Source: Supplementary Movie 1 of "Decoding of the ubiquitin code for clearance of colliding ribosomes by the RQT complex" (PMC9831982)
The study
The authors ask how the RQT complex, made of the RNA helicase Slh1 and the accessory proteins Cue3 and Rqt4, recognises collided ribosomes marked with ubiquitin. They combine yeast biochemistry with high-speed atomic force microscopy (HS-AFM) of purified proteins.

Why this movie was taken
It is the starting point for the HS-AFM work, showing Slh1, the largest subunit, without Cue3 or Rqt4. There are no cells and no fluorescence: purified budding yeast Slh1 lies on mica in buffer (the listed buffer has no ATP or ribosomes) at room temperature. The particle belongs to the group the authors call Class1, one of the orientations on mica. It is a single view; in HS-AFM images like this the colour shows height, normally brighter for higher. The file opens with a title card ("Slh1", "Frame rate: 10 fps"), then a clock in seconds is printed, reaching 11 s; imaging is 0.1 s per frame. The authors say they added labels with arrows to their movies. No scale is known.

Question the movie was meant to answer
What shape does a single Slh1 molecule have, and does any part of it change over time?

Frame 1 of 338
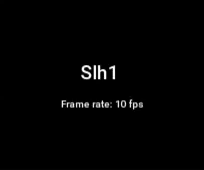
Slh1 is the motor of the RQT complex, a Ski2-like RNA helicase of a little over 200 kDa. From its sequence and its relatives Brr2 and ASCC3, it carries two helicase cassettes in tandem, each with RecA-like domains and a Sec63-type module, plus an N-terminal extension. In yeast, when ribosomes collide on an mRNA, the ligase Hel2 marks uS10 with K63-linked ubiquitin chains. Cue3 and Rqt4 help RQT recognise those chains, and Slh1 then uses ATP to split the leading ribosome, probably by pulling on the mRNA, so that the stalled nascent chain can go to quality control.

Here Slh1 is alone on mica, without its partners, ribosomes or any listed ATP. The experiment therefore asks about the protein's resting architecture: whether the cassettes appear as separate lobes, and whether any part moves. Motion under these conditions would most likely be thermal flexing of linked domains, perhaps limited or nudged by the mica and the scanning tip, rather than helicase cycling. At 0.1 s per image, faster domain motions would be blurred or missed.

No molecule is visible yet: the frame is a title card naming Slh1 and the 10 fps rate, so its shape and conformational state remain unknown.

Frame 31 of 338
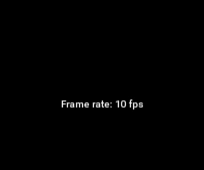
Slh1 has still not come into view: the title card persists with only the frame rate left on it, so this interval says nothing about the protein's shape or motion. No time has passed for the molecule either, because the experimental clock has not started.

The remaining rate does set what the coming images can reveal. Slow rearrangements, such as one helicase cassette swinging relative to the other, or a flexible segment leaving and rejoining the body, could be followed if each state lasts a few tenths of a second or longer. The tip builds each image line by line, so a segment that moves faster than that would probably look smeared, broken up or simply absent. A missing part in a single image would therefore be weak evidence that Slh1 had folded it away; a change that holds over several images would be stronger.

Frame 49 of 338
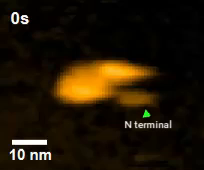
Slh1 first appears as a body with two high points and a lower, smaller lobe beside it, as expected for a protein built from linked domains. Against the 10 nm bar now shown, the whole particle is about 30 nm long, though the tip broadens it. The two peaks, about 11 nm apart and joined by high material, may be the two helicase cassettes packed together; nothing in this image identifies either one.

The authors label the lower lobe as the N-terminal part. It lies alongside the body's tapering end, separated from it by a gap near mica level, and only faint material joins it to the rest of the body. That suggests a small domain held out on a thin or flexible connection, which could let it swing. Its low height fits a small domain lying on the mica, but rapid movement under the tip could also weaken it. This is the starting pose, so no motion can be inferred yet.

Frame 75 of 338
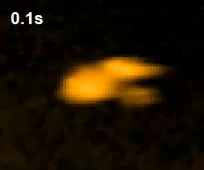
Slh1 keeps the same architecture in the next image, 0.1 s later: two joined high parts, with the low N-terminal lobe still held alongside the tapering end. The opening image was held on screen, so this is only one step of molecular time. Seeing the lobe again in nearly the same place makes a one-image scanning error less likely, and suggests the N-terminal part can hold a pose for at least about 0.1 s.

The whole particle sits roughly 1–2 nm from its earlier position, which probably reflects slight sliding on the mica or drift of the stage rather than a conformational change. The N-terminal lobe shifts a little less than the body and looks broader, and low material now fills the inner end of the gap between them. The lobe may have rocked slightly toward the body on a flexible connection, but a difference this small between two images could also come from the scanning tip.

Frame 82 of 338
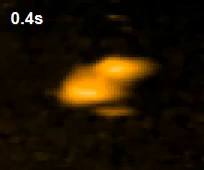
The N-terminal part of Slh1 is mobile while the helicase body largely holds together. The lobe faded at 0.2 s, when only faint material lay between the two high parts. It returned at 0.3 s as a thin strip farther from the tapering end, and by 0.4 s it lay along the flank of the larger high part. Its centre has moved roughly 7–8 nm since 0.1 s, while the two peaks stay about 10–11 nm apart and the body barely moves, so sliding or drift of the whole particle cannot explain it.

This supports a small domain on a flexible tether, probably swinging by thermal motion, since no ATP is listed. The strip covers only a few scan lines, as expected if the domain moved while being imaged; the tip may also have pushed it. At 0.2 s it could have been briefly tucked against the body or simply moving too fast to record. The gap at 0.4 s probably hides a tether too thin to resolve, rather than meaning detachment.

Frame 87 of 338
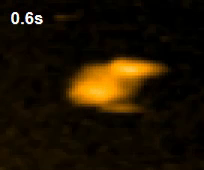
The N-terminal part of Slh1 swings back and forth rather than drifting away. At 0.5 s it had left the flank of the larger high part and reached out beside the tapering end, tilted away from the body with only low material at its inner end. By 0.6 s it was back along the flank, now touching the body. Each step is roughly 9–11 nm within one image interval. Returning to nearly the same place supports the flexible tether proposed earlier and argues against detachment at 0.4 s. Thermal motion is still the simplest cause, perhaps with the flank and the outer site as brief resting places.

The two high parts stay joined, with peaks about 10–12 nm apart, so the body shows no clear opening or closing; its 3–4 nm shift by 0.6 s is probably sliding or drift. The lobe's abrupt lower edge at 0.6 s may mean it moved between scan lines. The isolated strip far from the body at 0.5 s is more likely loose material or scanning noise than part of Slh1.

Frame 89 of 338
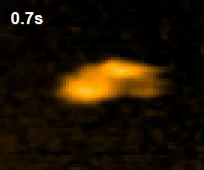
The N-terminal part of Slh1 has left the flank of the larger high part again and is back beside the tapering end, its third visit to that region after 0–0.1 s and 0.5 s. It moved about 9 nm while the body shifted 2–4 nm in roughly the opposite direction, so sliding or drift cannot account for the change. This return strengthens the idea of a tethered domain exploring a limited area, probably by thermal motion, although one image per 0.1 s cannot reveal its path or how many excursions it made in between.

This time the domain sits closer to the tapering end, and low material bridges the gap, so it may be brushing the body there. Its stepped height between scan lines and sharp lower edge suggest instead that it was still moving under the tip. The two high parts remain joined, about 11–12 nm apart, with no clear hinge motion.

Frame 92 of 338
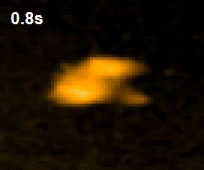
The N-terminal part of Slh1 stays out beside the tapering end this time instead of returning to the flank, so the outer region can hold it, or be revisited, across two successive images. The lobe now sits about 2 nm farther from the tapering end once the body's own shift of about 2 nm is subtracted. The gap reopens to near mica level at its outer end, so any contact there at 0.7 s was brief.

At its inner end, low material slopes from the lobe to the body near the junction of the two high parts. This is the clearest hint so far of where the flexible tether joins, though tip broadening could also create such a bridge.

The high parts remain joined, about 10–11 nm apart. The tapering end looks shorter, but body and lobe share an abrupt lower edge, so a small slip of the whole particle during scanning is as likely as a change in the helicase body.

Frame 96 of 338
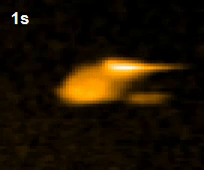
The N-terminal part of Slh1 stays on the outer side of the body, so it has now been found in this region in four successive images (0.7–1 s), though it could have left and returned between them. It still wanders there: at 0.9 s it sat about 3 nm farther out, with a gap near mica level separating it from the body, and by 1 s it had moved back about 4 nm. These smaller steps suggest local thermal motion on a slack tether, perhaps with weak, transient contact with the mica. Its flat, strip-like outline at 1 s probably reflects movement between scan lines rather than unfolding.

The helicase body remains one piece. Its peaks measure about 12–13 nm apart, slightly more than before, but this is weak evidence for opening: at 1 s one high part carries a very tall, narrow streak along the scan direction, most likely a tip-tracking error. The stray strip far from Slh1 at 0.9 s is gone by 1 s, so it was probably loose material or noise.

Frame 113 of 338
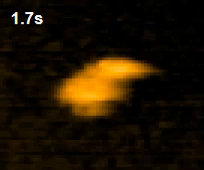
The N-terminal part of Slh1 swings twice from beside the tapering end round to the far side of the larger high part. It thinned to a strip beside the tapering end at 1.1 s and broke into separate scan-line streaks at 1.2 s, as expected if it moved faster than the tip could trace it. It reached the flank of the larger high part at 1.3 s, still slightly separated, and pressed against its far end at 1.4 s. Streaks on the outer side at 1.5 s show it had left again; it was a compact lobe just off the flank at 1.6 s, and by 1.7 s it touches the far end once more, about 16 nm from its 1 s position.

The lobe is as well resolved just off the flank at 1.6 s as pressed against the body, so contact is not needed to make it traceable. Repeated returns to the same arc fit thermal motion of a tethered domain, perhaps with weak, reversible contacts, though mica or the tip could also favour these sites. Such reach might help it meet binding partners, which is a guess here.

The helicase body stays joined, with peaks about 11–13 nm apart; the very tall streak vanished by 1.1 s, supporting a tip-tracking error.

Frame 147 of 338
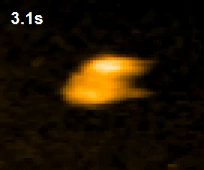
The N-terminal part of Slh1 keeps sampling the same arc around the larger high part, and its contact with the flank proves short-lived. The compact lobe touching the far end at 1.7 s stood clear of the body by 1.9 s, about 8 nm away. It then held within about 1–2 nm of one site under the tapering end for three images (2–2.2 s), projected outward as a strip at 2.4 s, lay against the flank at 2.7–2.8 s and was back near its 2.4 s position by 3.1 s. These returns support a flexible tether moved by heat. At 2.6 s no separate lobe was visible and the larger high part looked taller for that one image; the domain may have sat on top, or the tip may have misread the height.

The helicase body changes too. Until 2.8 s the two high parts were usually level, with peaks about 11–12 nm apart. At 2.9 s the tapered part rose clearly above the other and it stays taller through 3.1 s, while the peaks sit about 9–10 nm apart. Three images in a row make a single tip error unlikely, and the lobe is visible elsewhere at 3.1 s, so it is not simply lying on top. The body may have rocked or rolled on the mica, or flexed slightly.

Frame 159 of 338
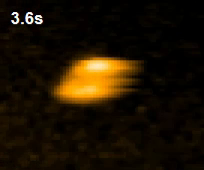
The N-terminal part of Slh1 appears to pull in against the helicase body for a few images, then swing out again. The outward strip at 3.1 s shrank to short streaks at 3.2 s, when a low shelf lined the larger high part. At 3.3–3.4 s no separate lobe was visible, but that part had a broader, stepped margin, as if the domain were tucked beside it. The strip projected again at 3.5 s. By 3.6 s several thin streaks fan out between the larger high part and the tapering end, probably the domain moving during the scan. A tucked state lasting about 0.2 s is plausible, though an unresolved, fast-moving domain could look similar.

The helicase body keeps its altered look: the tapered part stays clearly the taller in all five images, most strongly at 3.3–3.4 s, and the peaks close from about 8 nm to about 7 nm by 3.5–3.6 s. The joined body may be flexing, or rolling on the mica so that one end lifts and the peaks appear closer. A tucked domain could add height at 3.3–3.4 s, but the extra height remains at 3.5 s, when the strip is out. The several-nanometre shift of the whole body at 3.6 s is probably sliding or drift.

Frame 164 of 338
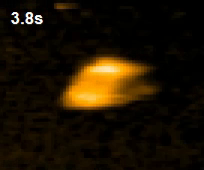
The N-terminal part of Slh1 settles from fast, unresolved motion into a lobe that can be traced again, in the gap between the two high parts. The thin streaks of 3.6 s gave way at 3.7 s to a small nub close under the tapering end, and by 3.8 s to a broad, low lobe nearer the larger high part. That is about 4 nm, of which roughly 2 nm is the whole particle shifting, so the domain's own swing was modest. Low material still bridges the lobe to the body, which fits a tether.

The tapering end remains visible beside the lobe at 3.8 s, so the two are separate features. At 3.7 s the nub sits so close to the tapering end that it could instead be an irregular edge of the body, and its identity is less certain there.

The tapered part is still the taller. The peaks are about 8 nm apart at 3.7 s and 9 nm at 3.8 s, so the closer spacing has eased a little but not returned to the 11–12 nm of the early images. This fits slight rocking or rolling of a joined helicase body, though scan distortion remains possible.

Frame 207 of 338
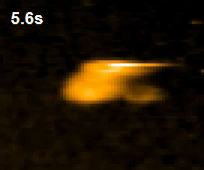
The N-terminal part of Slh1 alternates between blurred or unresolved states and a distinct lobe. After reaching outward as an arm at 4 s it left only short streaks at 4.1 s, and no separate lobe stood out at 4.4 s, so it was either tucked in or moving too fast to trace. A compact lobe lay against the flank of the larger high part at 4.7 s. At 4.9 s a detached, low blob lay beyond the tapering end, about 20 nm from the body's centre, with no lobe elsewhere: perhaps the domain at full stretch, though loose material is possible. It was back as an outer lobe at 5.1–5.2 s, unresolved at 5.3 s, and has stayed at about the same outer site for three images by 5.6 s. This still fits thermal motion on a tether.

The tapered part of the helicase body remains the taller in nearly every image, including 5.4–5.6 s, when the lobe is clearly elsewhere. A domain lying on top therefore cannot account for the extra height throughout; rocking or rolling on the mica fits better, with the tip probably exaggerating it. The thin, very tall streak at 5.6 s is most likely tip error. The peaks mostly lie about 7–10 nm apart where both can be resolved, without a sustained trend.

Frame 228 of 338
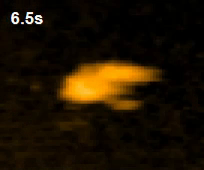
The N-terminal part of Slh1 shifts from a wide, poorly resolved excursion to rapid swings around the larger high part. At 5.7 s a thin strip lay well beyond the body while low material filled the gap under the tapering end, so the domain may have been caught at full stretch or recorded twice in one scan. At 5.9 s a low nub sat under the tapering end, and at 6 s a short tail left the outer edge of the larger high part. It formed a lobe joined there at 6.2 s, swung about 8 nm along the flank at 6.3 s, reached out about 10 nm as a strip at 6.4 s and had come partly back by 6.5 s, while the body barely moved. This fits thermal motion on a tether.

The helicase body changes state in this interval. The tapered part stayed tall through 6.1 s, a little over 3 s after it first rose, then fell to about the height of the other at 6.2 s and is lower than it by 6.4–6.5 s. Its end looks blunt at 6.5 s. Where both peaks can be separated, they are again about 9–11 nm apart. The change is therefore reversible, as expected for rocking or rolling of a joined body on mica; a change at the tip could also contribute. No sustained opening is seen.

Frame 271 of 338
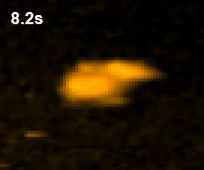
The N-terminal part of Slh1 sweeps most of its arc again, and now pauses on the way. At 6.7 s the lobe was broad and joined to the flank of the larger high part. By 7 s it stood about 6 nm farther out, clear of the body, and it held within about 1 nm of that site through 7.2 s. At 7.3 s it had swung about 9 nm to the outer tip of the tapering end, where it is still seen as a distinct lobe at 7.4 s. Streaks at two levels at 7.7 s suggest it was moving during the scan; it then settled beside the larger high part at 7.8–8 s, and by 8.2 s a low strip lies along that part's edge, as if the domain were tucked there.

Pauses of two or three images at several sites suggest weak, transient contacts with the mica or the body on top of thermal motion on a tether. Low material still links the lobe to the body at 7.4 s and 8 s, in the region between the larger high part and the tapering end.

The two high parts are mostly near equal in height or the larger one slightly taller, and the resolved peaks are usually about 10–12 nm apart, so the helicase body stays joined without sustained opening.

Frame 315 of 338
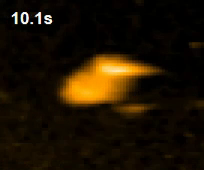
The N-terminal part of Slh1 leaves its tucked position, ranges along the flank of the larger high part, then goes unseen before returning. It stood just off the body as a thin strip at 8.5 s, moved to the far end by 8.7–8.8 s, and formed a compact lobe across a clear gap at 8.9 s. From 9 to 9.4 s no separate lobe is visible, the longest such stretch so far, and only faint streaks appear at 9.5 s. It was a broad lobe at the far end at 9.6 s, an outward arm at 9.7 s, unresolved again at 9.8–9.9 s, and by 10.1 s is a flat lobe clear of the body, about 4–5 nm from its 8.9 s position. Heat-driven motion on a tether still fits; the 0.5 s gap could be docking on the body, or motion too fast to record.

The helicase body changes more gradually. The tapered part had no distinct peak at 8.5 s and stayed the lower part through 9.1 s. It rose from 9.2 s and now stands above the other, with peaks about 10 nm apart. The joined cassettes may be rocking on the mica. The domain is visible elsewhere at 10–10.1 s, so it is not the cause of the added height there, though the sharp tail along the scan direction is probably partly tip-tracking error.

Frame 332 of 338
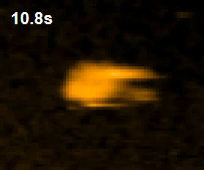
The N-terminal part of Slh1 swings between two sides of the larger high part in this interval. From its outer site at 10.1 s it moved in beside the tapering end, seen as a low shelf at 10.2 s and a short arm joined to the body at 10.3 s. Streaks at several levels at 10.4 s suggest fast motion, and by 10.5 s a lobe hung off the far end of the larger high part, about half a body length from the 10.3 s arm. At 10.7 and 10.8 s the arm reappears beside the tapering end along with a thin streak near the 10.5 s side. One domain could be caught at both places during a scan, as expected for heat-driven motion on a tether, but the streak covers only a line or two and stands higher than the lobe usually does, so a tip error is also possible.

The tapered part kept its prominence until 10.7 s, then dropped nearly level with the other at 10.8 s. One image cannot tell a rocking of the body from slipping during the scan, which could also flatten it. The body remains joined, with peaks about 9–11 nm apart.

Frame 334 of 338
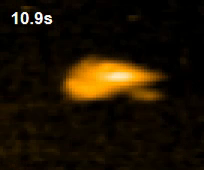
The N-terminal part of Slh1 probably holds its position beside the tapering end. The low arm there has stayed within about 1–2 nm of its 10.8 s position and now reads as a small lobe, while the thin streak at the far side of the larger high part has gone. Losing the streak but not the arm fits a domain that was briefly caught elsewhere during the last scan, or a tip error in that streak. A clear notch now separates the lobe from the larger high part, leaving low material toward the base of the tapered part. That could mark the tether side.

The tapered part is again clearly the taller, across several scan lines, so the levelling at 10.8 s was the brief change, perhaps rocking or a scanning slip. The peaks' spacing changes by only about 1 nm, so the helicase body shows no opening.

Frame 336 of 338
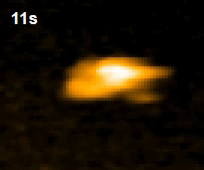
The N-terminal part of Slh1 probably stays beside the tapering end, moving about 1 nm or so in this step, so a feature has now been seen there in four successive images (10.7–11 s). The lobe keeps about the same height as at 10.9 s, and low material now fills the inner part of the gap to the tapering end. This could be the tether or tip broadening. The tapering end reaches slightly farther out while the lobe hardly follows, which modestly favours two separate structures. The pause may reflect weak contact with the body or the mica.

The tapered part rises further and broadens across several scan lines. The lobe is visible elsewhere, so it is not the cause, although tip-tracking error may exaggerate the height. The cassettes may be rocking, but the peaks' spacing changes by only about 1 nm.

Over 11 s, Slh1 thus appears as a joined two-peaked body with a mobile N-terminal part, most simply driven by heat. Whether that mobility helps it find Cue3, Rqt4 or ribosomes is not tested here.

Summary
Slh1 is the helicase motor of RQT. Ubiquitin on collided ribosomes helps recruit the complex, and Slh1 then uses ATP to split the leading ribosome, but here it is alone with no listed ATP. From 0 to 11 s it remains a body of two joined high parts, one larger and rounder, one tapered, possibly its helicase cassettes, with a small, low N-terminal lobe. The lobe ranges over one sector, from the tip of the tapered part (7.3–7.4 s) through the gap between the parts (0–0.1 s, 2–2.2 s) to the far flank of the larger part (1.4, 1.7, 10.5 s). It sometimes pauses, as at 7–7.2 s and 10.7–11 s, and sometimes cannot be resolved, longest at 9–9.4 s. Thermal motion on an unresolved tether is the simplest explanation. The body changes more slowly: the tapered part stood taller from 2.9 to 6.1 s, with peaks about 8 nm apart instead of 11, then fell level or lower, and rose again from 9.2 s. No sustained opening is seen.

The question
Largely answered for this particle. Slh1 is an elongated, two-peaked body about 30 nm long (tip-broadened), with a small, low lobe beside it, best seen at 0–0.1, 1.9 and 7–7.2 s. Yes, a part changes over time: the lobe moves by up to about 10 nm or more between images while the body moves little, most clearly at 0.3–0.7 s and 1.3–1.7 s. Its identity rests on the authors' label and on their movie of Slh1 lacking the N-terminal region: the two peaks remain, about 11 nm apart, but no comparable lobe swings beside them. A sizeable feature outside the average body outline appears in about half of the images here and about 7% there. The ribosome-bound structure of RQT also lacks residues 1–217 of Slh1 (PMC9938168), as expected for a mobile domain. Whether the cassettes themselves flex is unresolved. One molecule on mica cannot establish rates of motion or behaviour in solution, though the authors' Class2 movie also shows a flickering appendage.

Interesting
First, the lobe intermittently disappears (3.3–3.4, 9–9.4 s). It may dock on the body. In the related helicase Brr2 the N-terminal region can fold back and inhibit the helicase, and in human ASCC3 this region binds ASCC2, the counterpart of Cue3 (PMC7608686), so docking could alternately hide and expose a partner site. Confidence is low to moderate, since fast motion looks similar. Faster scanning, crosslinking mass spectrometry, and imaging with Cue3 bound could separate these.

Second, the tapered part's height switched in phases lasting seconds, far slower than the lobe. The lobe is often visible elsewhere during the tall phase (5.4–5.6 s), so it is not simply lying on top. Confidence is high that the change is sustained in the images, low about its cause: rocking cassettes, rolling on mica, or a change at the tip. Many molecules, simulated AFM images, and ATP analogues or RNA would test this.

Third, the narrow point of the tapered part may not be a real protrusion. It always lies along the scan direction, and Cue3 and N-terminally truncated Slh1 also show longer tails on that same side. Confidence is moderate that the tip sharpens it. Rotating the scan direction would tell.

